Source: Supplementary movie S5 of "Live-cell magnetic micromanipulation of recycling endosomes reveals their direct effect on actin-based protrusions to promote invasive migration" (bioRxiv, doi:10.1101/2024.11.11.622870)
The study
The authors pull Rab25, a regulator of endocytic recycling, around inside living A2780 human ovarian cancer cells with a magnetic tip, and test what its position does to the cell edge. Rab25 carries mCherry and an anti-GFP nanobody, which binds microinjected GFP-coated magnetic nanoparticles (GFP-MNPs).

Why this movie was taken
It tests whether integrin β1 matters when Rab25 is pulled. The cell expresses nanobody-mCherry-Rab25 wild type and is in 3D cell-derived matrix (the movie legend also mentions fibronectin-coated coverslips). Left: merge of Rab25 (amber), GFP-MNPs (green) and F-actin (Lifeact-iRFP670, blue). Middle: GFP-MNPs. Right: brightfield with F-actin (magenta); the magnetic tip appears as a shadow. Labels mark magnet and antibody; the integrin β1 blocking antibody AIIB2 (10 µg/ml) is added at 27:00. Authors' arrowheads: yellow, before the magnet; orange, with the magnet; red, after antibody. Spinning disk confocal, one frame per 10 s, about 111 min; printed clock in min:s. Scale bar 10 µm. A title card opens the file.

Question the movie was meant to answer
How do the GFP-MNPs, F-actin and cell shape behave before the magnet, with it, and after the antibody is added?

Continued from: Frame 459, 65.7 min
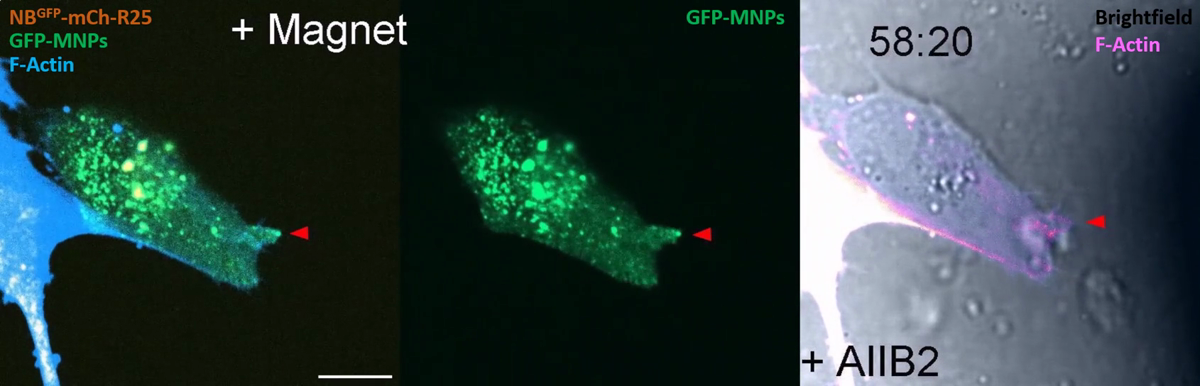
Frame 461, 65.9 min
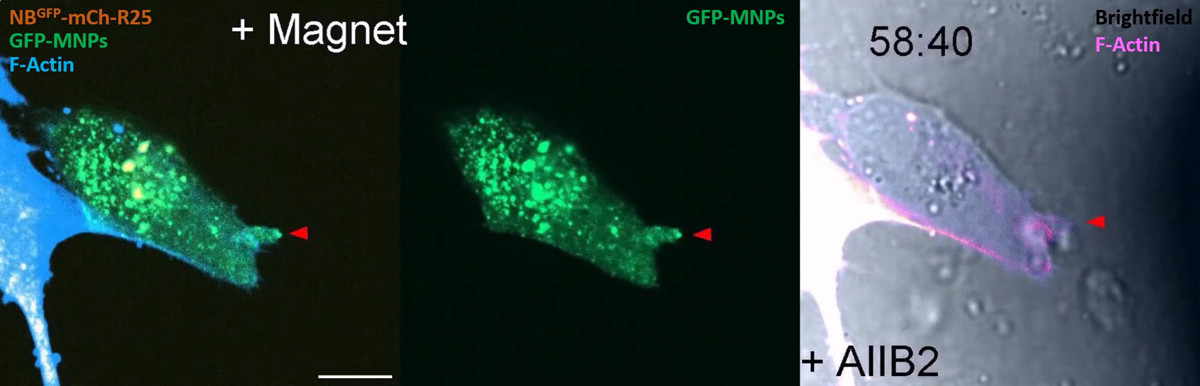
The cell stays in the same near-steady state, and 20 s brings no net response to the magnet under AIIB2. The particle punctum remains at the tip of the upper lobe, which looks slightly fuller behind it but reaches no further. F-actin still concentrates at the lobe's base rather than around the particles, and the lower lobe keeps its smooth margin and corner. GFP-MNP signal brightens by about a tenth across the whole cell in this one step, so the fuller lobe most likely reflects a small focus shift rather than new particles arriving or renewed protrusion.

The Rab25-positive clusters and the many smaller puncta around them keep their arrangement. That stability suggests most of the particle-bearing compartment remains held by cytoskeletal links and crowding, and that the pull is too weak at this distance to move it. Rab25 is still undetected in the upper lobe.

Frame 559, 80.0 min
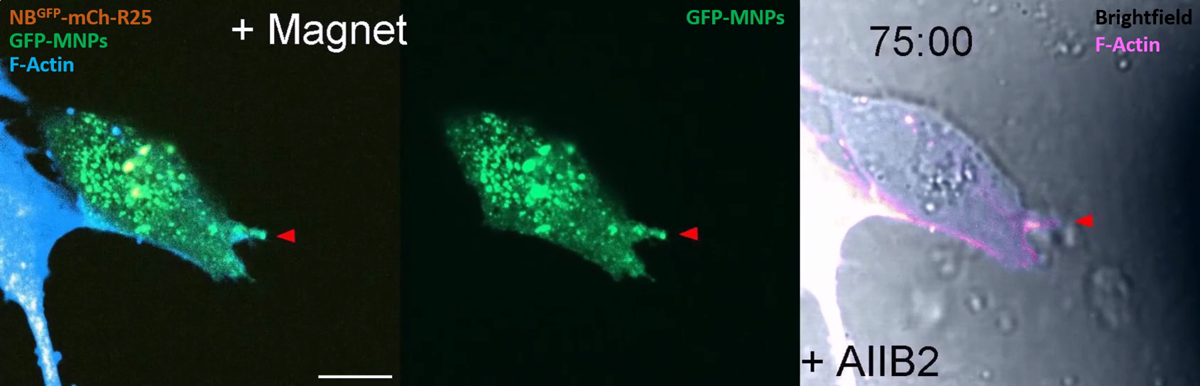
The cell front is now losing ground, ending the near-steady state I described. The upper lobe's tip withdraws about 2 µm over these 16 min, slowly at first and fastest in the last few minutes. The edge between the lobes caves in, and late on the lower lobe tapers and pulls back, leaving a thin process that resembles a retraction fibre still attached at its old corner. This directional loss exceeds the earlier flicker, and fits cortical tension overcoming adhesions that can no longer be renewed while AIIB2 blocks β1.

The GFP-MNP punctum travels back with the upper tip, so particles stay at the edge without sustaining it; F-actin is strongest at the lobe's base. The Rab25-positive clusters and cell rear do not shift, arguing against wholesale detachment. Because this comes over 30 min after the antibody and Rab25 remains undetected at the tip, slow adhesion loss or light stress could also explain it.

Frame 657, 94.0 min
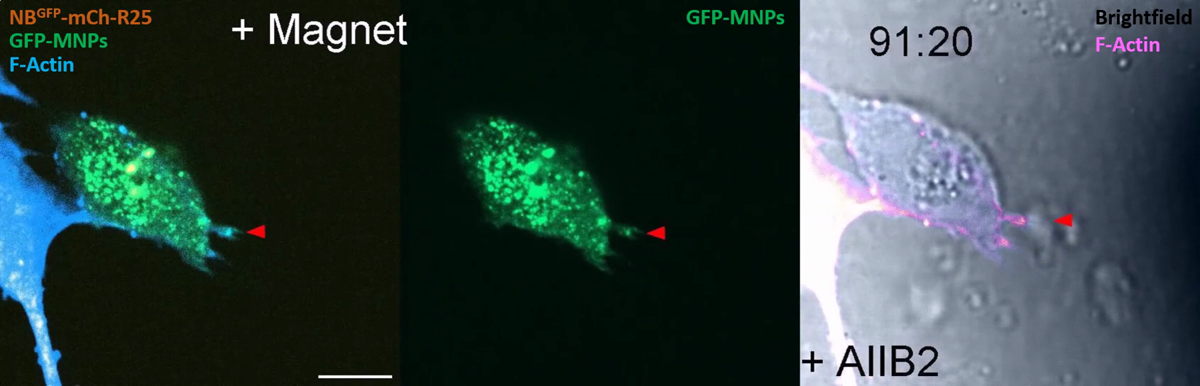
The cell has moved from giving ground at its front to shortening from both ends, which fits contractile tension outpacing adhesion while β1 is blocked. Over these 16 min, the upper tip and the lower lobe each withdraw by roughly 4 µm. The cell body edge pulls back with them, leaving thin, spiky processes that are probably retraction fibres held by a few remaining attachments. The GFP-MNP signal travels back with the upper process as it thins to a narrow stalk, ending small and faint, so particles at the edge do not rescue it.

F-actin shifts from the base of the upper process into the process itself and is densest in its outer part by the end, with a second focus at the lower process. No lobe forms from either, so this is probably actin condensing in remnants under tension rather than new protrusion.

The cell's rear also draws in by about 1.5 µm. The Rab25-positive clusters barely shift between the two converging ends, so they are not being pulled forward. Shrinkage this broad suggests general loss of adhesion or light stress as readily as a Rab25-specific failure, and this cell alone cannot separate them.

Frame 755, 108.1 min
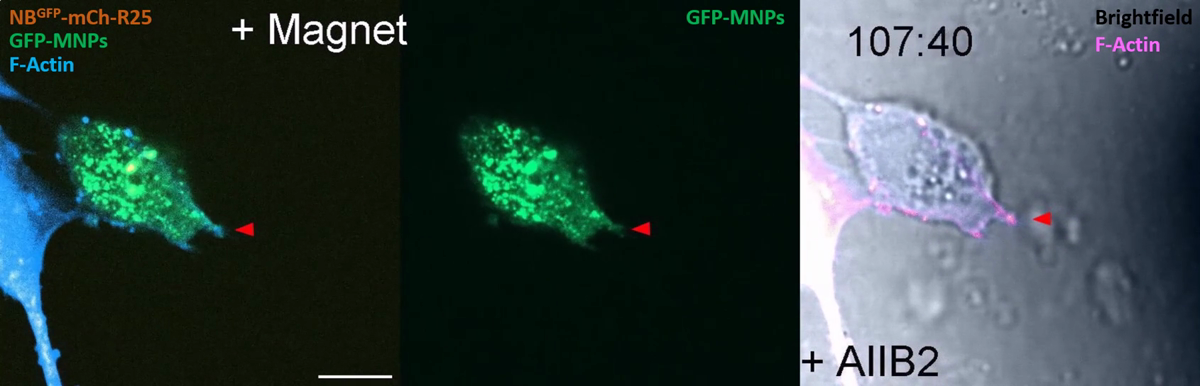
The cell keeps pulling its front in, so about 80 min after AIIB2 it is shorter and more compact, with the magnet label still on. The lower lobe goes first, losing roughly 3 µm mostly within the first 5-7 min and ending as a short stub. The upper process withdraws more gradually, by about 2 µm, and becomes a stubby spike. The rear shifts by under 1 µm, so the two-ended shortening has become mainly frontal. Contractile cortex is probably drawing in the last attachments, which the cell cannot renew while β1 is blocked.

The upper process keeps F-actin along its stalk and tip but does not advance, so it is probably a tensed remnant rather than a growing protrusion. Its GFP-MNP signal is now faint, and the Rab25-positive clusters have not moved forward.

The uninjected neighbour's actin-rich edge also thins where it meets this cell. It receives the same antibody and light, so a general effect on adhesion or health remains possible.

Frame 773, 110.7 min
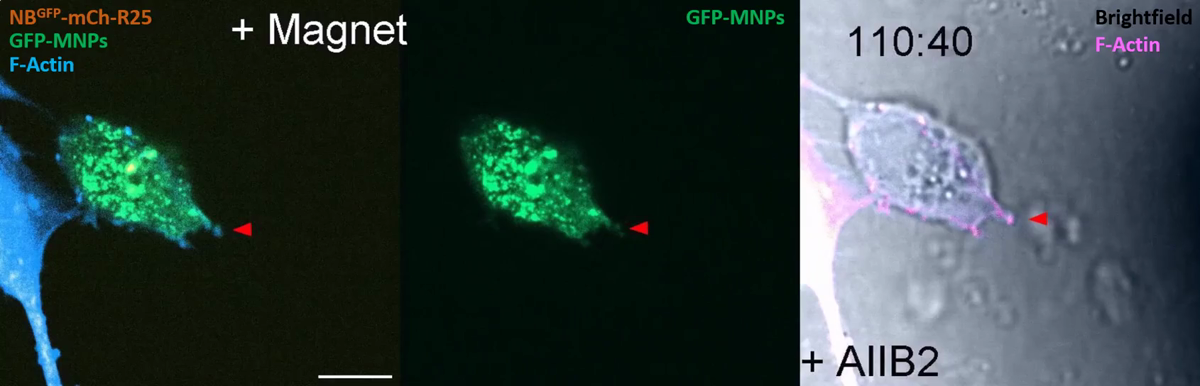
The cell's retraction has slowed almost to a stop, leaving it compact with two short remnants of its former front. Over these 3 min, the upper process draws in by only about half a micrometre. The lower stub loses most of a faint trailing fibre, while the cell edge behind it hardly moves. The upper process thins, with F-actin still visible at its tip, so a few attachments probably hold it against cortical tension while little new protrusion forms. A bright GFP-MNP punctum stays just behind the base of the upper process without gaining signal or moving outward; the tip stays faint and the Rab25-positive clusters do not advance.

Near the movie's end, the sequence is a particle build-up at the edge under the magnet, little growth before AIIB2, then weakening of edge actin and, much later, retraction. This fits a need for β1 engagement to sustain the front. However, without a comparable cell lacking the antibody, and with no Rab25 detected at the tip, general adhesion loss or light stress remains possible.

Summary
Rab25 endosomes are thought to recycle integrin β1 to the cell front, where ligand-bound integrin can anchor actin and promote its assembly. The magnet tests whether moving these endosomes moves the edge. On the printed clock, before the magnet (00:00 to about 05:00), the cell had two spiky actin lobes that turned over with little advance, and Rab25-positive clusters ahead of the nucleus. Under the magnet (06:00 to 27:00), GFP-MNP signal in the upper lobe rose about threefold, passing the process behind it by about 14 min. That lobe gained under 1 µm and the lower one lost 1-2 µm. The rear advanced about 3 µm, with the clusters (about 2.4 µm) and untagged vacuoles (about 2 µm) moving with it. Within 6 min of AIIB2 (27:00), the rear drew in almost 2 µm more and the lower lobe drew back over 1 µm. The upper lobe's actin rim then faded, mostly between about 32 and 39 min. The upper tip held until about 59 min while the lower lobe slowly gave ground; both then retracted by about 8 µm, leaving a compact cell at 110:40.

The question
Partly. Before the magnet, particles clustered behind a front that was remodelling without gaining ground. With it, particles clearly gathered in the upper lobe, but neither F-actin nor cell length increased (compare 06:00 with the last pre-antibody frame, 27:00). After AIIB2, particles stayed at the tip (36:00, 58:20) while the actin rim was lost, and the front later collapsed (about 75 min to 110:40). Particle presence therefore did not sustain the edge under β1 blockade. The weak growth beforehand makes inhibition of Rab25-driven protrusion hard to judge. In the same study's movie S4, another 3D-matrix cell without this antibody shows bright Rab25 puncta inside a process facing the magnet, something never seen here. Late retraction, undetected Rab25 at the tip and no matched antibody-free cell leave general adhesion loss or light stress open.

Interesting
First, small particles reached the lobe while large Rab25-positive clusters did not move selectively: untagged vacuoles in brightfield shifted forward with them by a similar distance. Cytoskeletal tethering may hold the clusters, and the tip particles may be unbound. I am fairly sure of the pattern, not the cause. Brighter Rab25 labelling, particles in cells lacking the nanobody, and brief nocodazole would test it.

Second, the upper rim lost about 40% of its F-actin signal within roughly 12 min of AIIB2, most of it over a 7 min span in which the lower cortex lost only about 5%, yet the front collapsed more than 30 min after the antibody. AIIB2 can speed release of α5β1 already bound to fibronectin, about fourfold with purified proteins (PMC5076510), so the delay suggests that clustered adhesions or other receptors kept holding after actin support weakened. I am moderately sure of the order, as a focus change at antibody addition affects actin signal. Imaging paxillin with AIIB2 or control IgG, with a ROCK inhibitor in parallel, would test this.

Third, the cell was already shortening before AIIB2, as its rear moved toward a front that did not advance; the rear then moved about twice as fast in the 6 min after the antibody and stopped. Ordinary rear release, contraction under the magnet and antibody-loosened adhesion could each contribute. I am confident of the shift, less so of the change in speed, which coincides with the focus change. Magnet-free cells, control IgG and myosin imaging would separate them.

